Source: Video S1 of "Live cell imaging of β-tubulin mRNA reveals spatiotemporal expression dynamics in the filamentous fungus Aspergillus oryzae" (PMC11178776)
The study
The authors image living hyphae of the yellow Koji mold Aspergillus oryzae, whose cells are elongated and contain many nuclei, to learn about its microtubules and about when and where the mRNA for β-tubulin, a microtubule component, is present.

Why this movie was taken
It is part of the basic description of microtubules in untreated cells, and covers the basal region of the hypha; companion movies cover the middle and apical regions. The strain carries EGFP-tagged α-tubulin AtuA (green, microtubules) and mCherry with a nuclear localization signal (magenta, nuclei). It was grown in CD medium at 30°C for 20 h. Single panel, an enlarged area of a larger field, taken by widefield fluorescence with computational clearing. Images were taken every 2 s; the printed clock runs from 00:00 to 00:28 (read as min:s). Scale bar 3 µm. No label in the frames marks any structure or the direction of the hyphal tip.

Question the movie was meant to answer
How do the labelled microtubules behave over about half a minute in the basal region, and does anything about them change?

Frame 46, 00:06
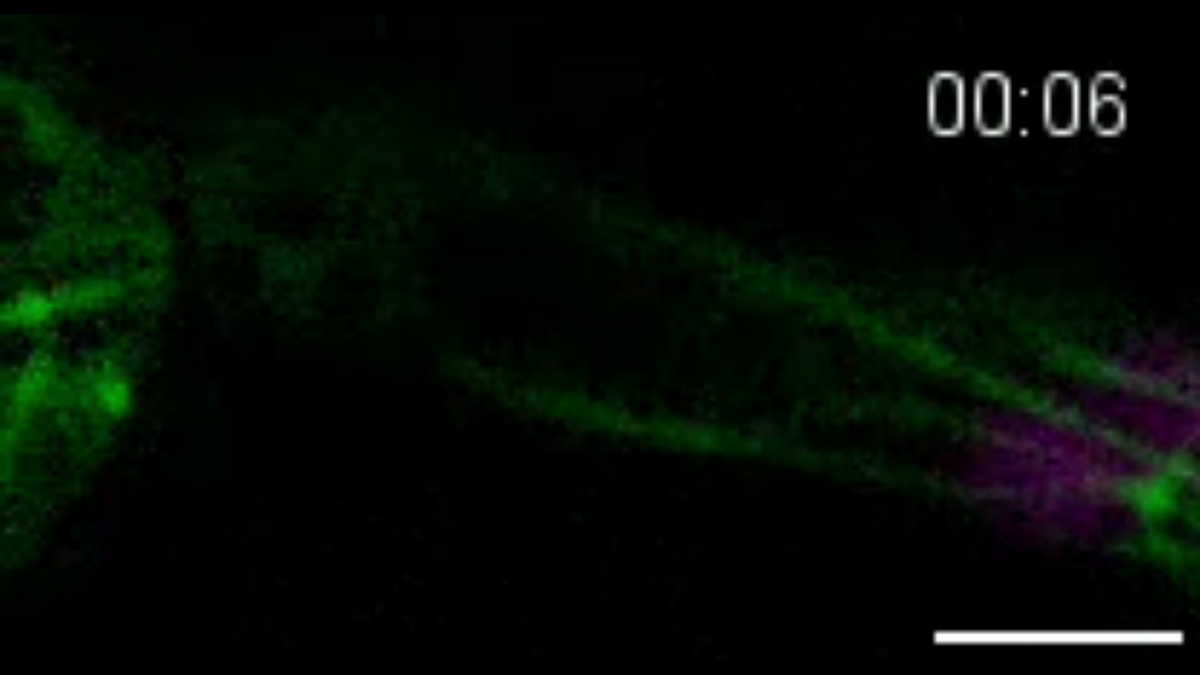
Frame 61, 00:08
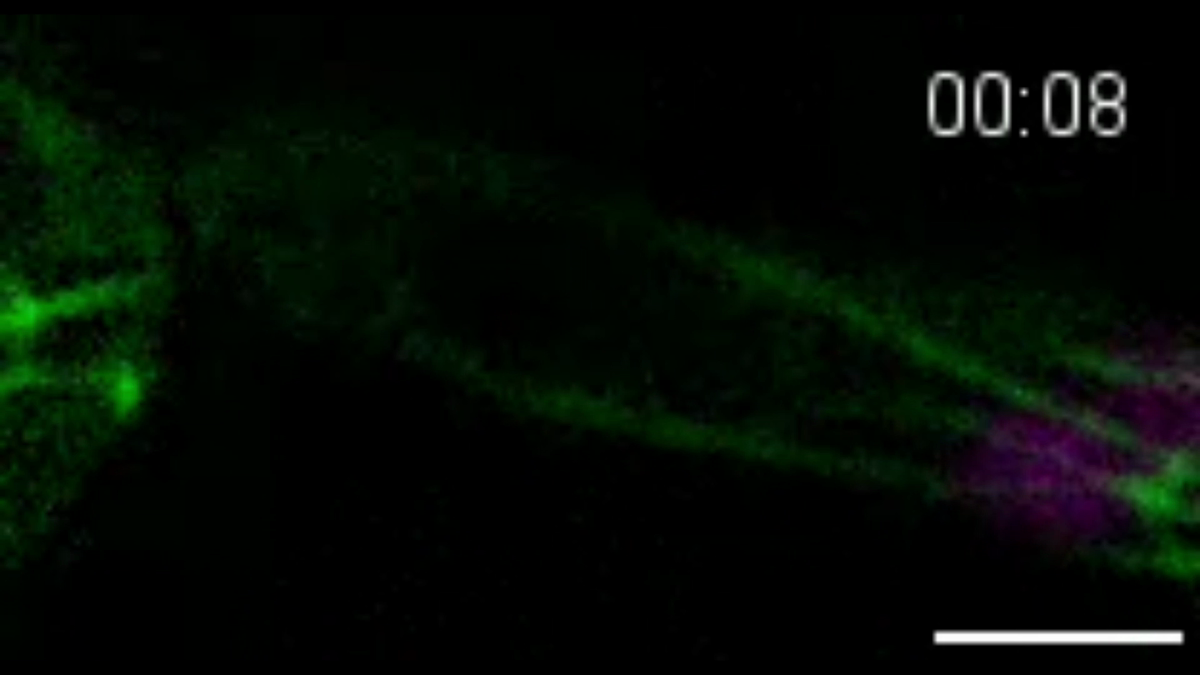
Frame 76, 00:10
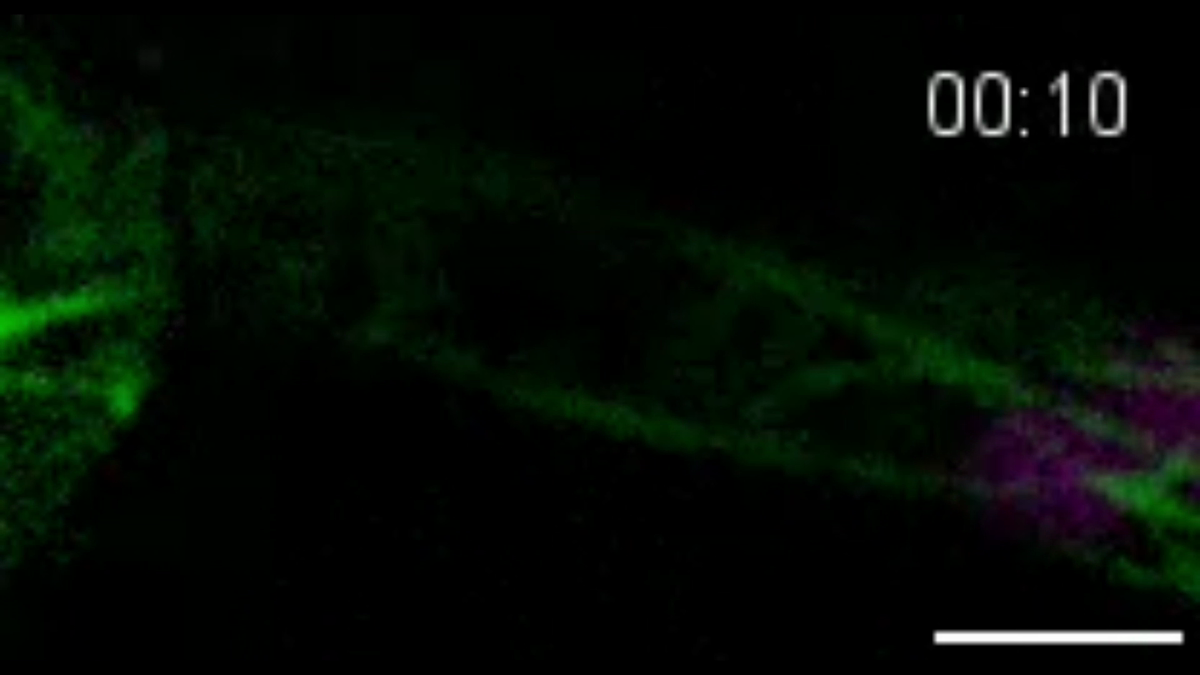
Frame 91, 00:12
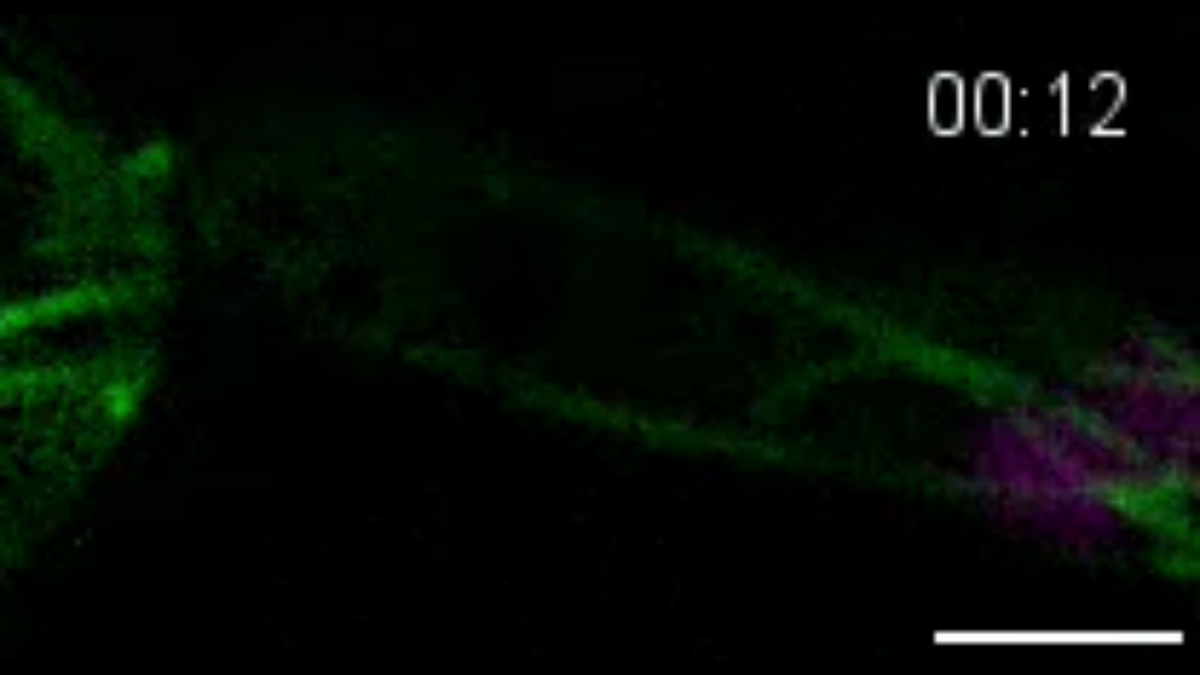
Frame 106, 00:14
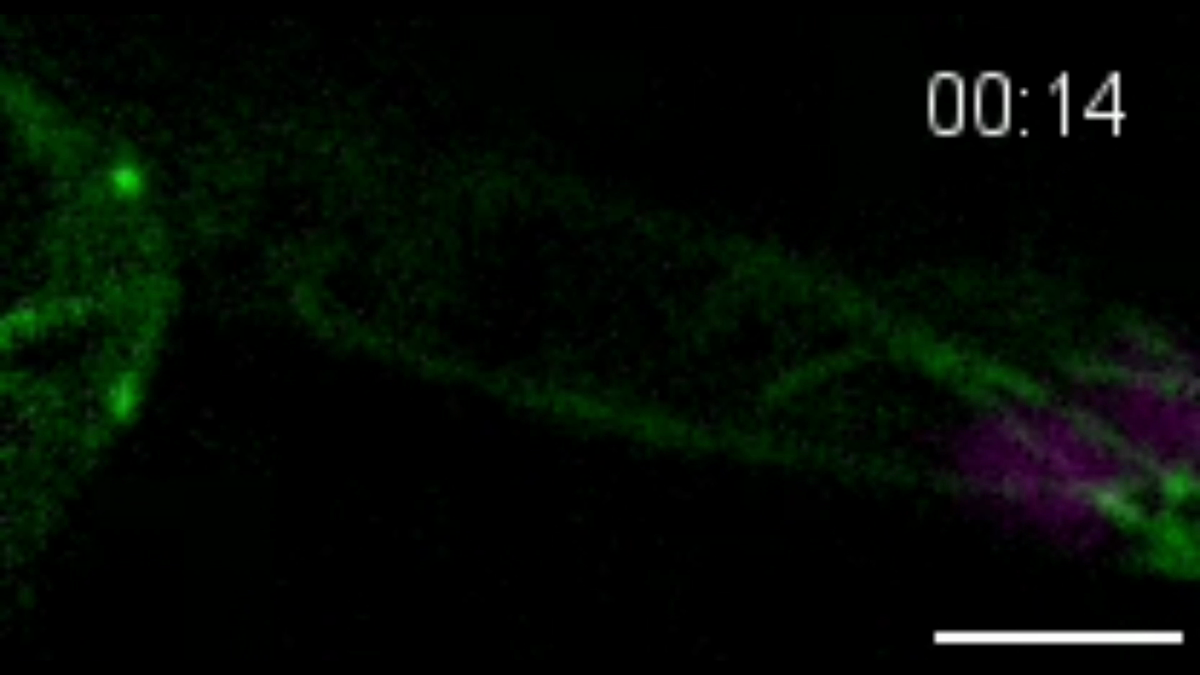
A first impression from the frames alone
A basal microtubule grows about 3 µm to the compartment end, then bends along the wall without shrinking back. Seen: the outer end lies farther from the nuclei in successive samples from 00:06 to 00:20 (about 3.2 µm, near 0.23 µm/s). From 00:22 to 00:28 it holds as a corner with a short segment along the end wall. The tip hooks sharply at 00:14 and is straight by 00:16. Known: fungal plus ends often undergo catastrophe after reaching the cortex. Inference: a non-growing region still supports fast polymerization, and contact here led to deflection and at least 6 s of persistence rather than immediate collapse. The end wall may capture or stabilize ends.

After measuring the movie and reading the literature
Basal microtubule reaches end wall and bends there
In the old, spore end of one Koji mold filament, one microtubule lengthens by about 3 µm in 12 seconds, meets the wall beside the spore, turns a small corner and is still there when the movie ends 8 seconds later.

The cell end in this movie is the oldest part of the filament: the rounded body at the left is the spore, and a transverse boundary shows where the germ tube joins it. One microtubule, lying along the lower side, was followed in one movie.

Two tests that the claim needs cannot be run: there is no marker of growing ends and no Z-stack. Wall capture is also untestable here, because there is one event and the movie stops while the end is still in place. The companion movies do not repeat the persistence (0 of 2).

The filament does get longer. Between 6 and 18 s its outer end advances 2.9 µm, at a fitted 0.24-0.26 µm/s. The steps are uneven, and most of the advance falls between 12 and 18 s at about 0.40 µm/s; a stricter tracker lost the faint outer part. I ran two further tests. The pattern along the shaft hardly moves step by step, about 0.26 µm in sum, while imposed shifts were recovered, so sliding of the whole filament is unlikely. The outer part is as sharp as the inner part from 14 to 18 s, which speaks against tilting into focus without excluding it.

After arrival, a corner that was absent before is present in 4 of 4 samples. It is resolved for only about half a micrometre; higher up, the line is the edge of the cytoplasm and was there beforehand. In one sample, at 20 s, the end spans the dark gap to the spore, and 2 s later it does not. That may be a pore contact or glare.

I read this as growth, contact, deflection and a short dwell (80%). The mechanism is inferred. The proposal that the wall captures ends is not supported: in fission yeast, ends dwell for 0.9 min at the cell tip before shrinking, under kinesin control, so 8 s needs no special wall.

In the companion movies, one end near the septum and one near the growing apex appear to draw back within seconds, yet bright pieces stay at both boundaries. This cannot carry a regional comparison.

The authors mark this end as elongating in Fig. 1C and state that elongation occurs in all hyphal regions, so growth in a non-growing region is already theirs. In Neurospora, growing ends also move toward the base. What is left is one example of an end bending at the spore-neck wall: a new case of a known behaviour.

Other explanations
1) A pre-existing filament tilts into the single plane: about 12%. For: no Z-stack, jump at 12-14 s, hooked end at 14 s. Against: ordered advance over several samples, and distal width (10-12 px) equal to proximal width (11-12 px) at 14-18 s. Widefield clearing could hide mild defocus, so it stays open.
2) Sliding of the whole microtubule: about 3%. Tested and came out against: shaft lag 0.00-0.07 µm per step, while imposed shifts were recovered. One contrary result: direct 6-18 s and 8-18 s comparisons gave -0.78 µm, away from the spore, so not sliding toward it; stepwise lags do not support it. A second, uniform filament sliding on a fixed bundle is not excluded.
3) The end entered a pore at 20 s and withdrew, leaving an apparent corner: about 20%, compatible with growth. For: the bridge in 1 of 15 samples. Against: spore glare beside it, and a corner signal that was absent before arrival.
4) Capture or stabilization specific to the basal wall: below 7%. n = 1, no comparison of dwell times possible.
5) Duplicate frames, drift or compression: below 2%.

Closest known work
PMC11178776 (opened; source): same end marked as elongating. Left over: what happens at the wall.
PMC4154295 (opened; nearest known behaviour): S. pombe interphase microtubules grow to the cell tip and dwell 0.9±0.4 min before shrinking. Same: contact then dwell. Differs: yeast cell tips, n = 256, here 1.
PMC6216294 (opened): S. pombe microtubules grow at 69 nm/s, dwell and shrink at cell ends under kinesin-7 and kinesin-8 control. Differs: mechanism tested there, none here.
PMC3741187 (opened): N. crassa EB1 homologue; comets at 0.64 µm/s, some moving from apical to basal, and MTB-3 persisting at mature septal pores. Differs: no single end followed to a spore-neck wall.
PMC4790857 (abstract only): notes the earlier proposal that polymerization forces bend microtubules near boundaries.
Left as new: one end bending at the spore-neck wall of an A. oryzae germ tube. My 10 searches found no open A. nidulans paper scoring end contact; papers outside this collection were not searched.

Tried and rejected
Fixed-gap tracker: lost the faint distal filament at 18 s and gave slopes near zero at high thresholds; replaced by a sustained-run rule, chosen after seeing that failure. First polyline kymograph: blurred by cytoplasm. Automatic tracking in S2: failed on two baselines. S3 profile: confused by crossing filaments. Signal far up the end wall: sought, no rise. 'Without shrinking back' cannot be fully upheld, since about 0.3 µm of straight signal at 20 s is gone at 22 s. Sliding: tested and disfavoured.

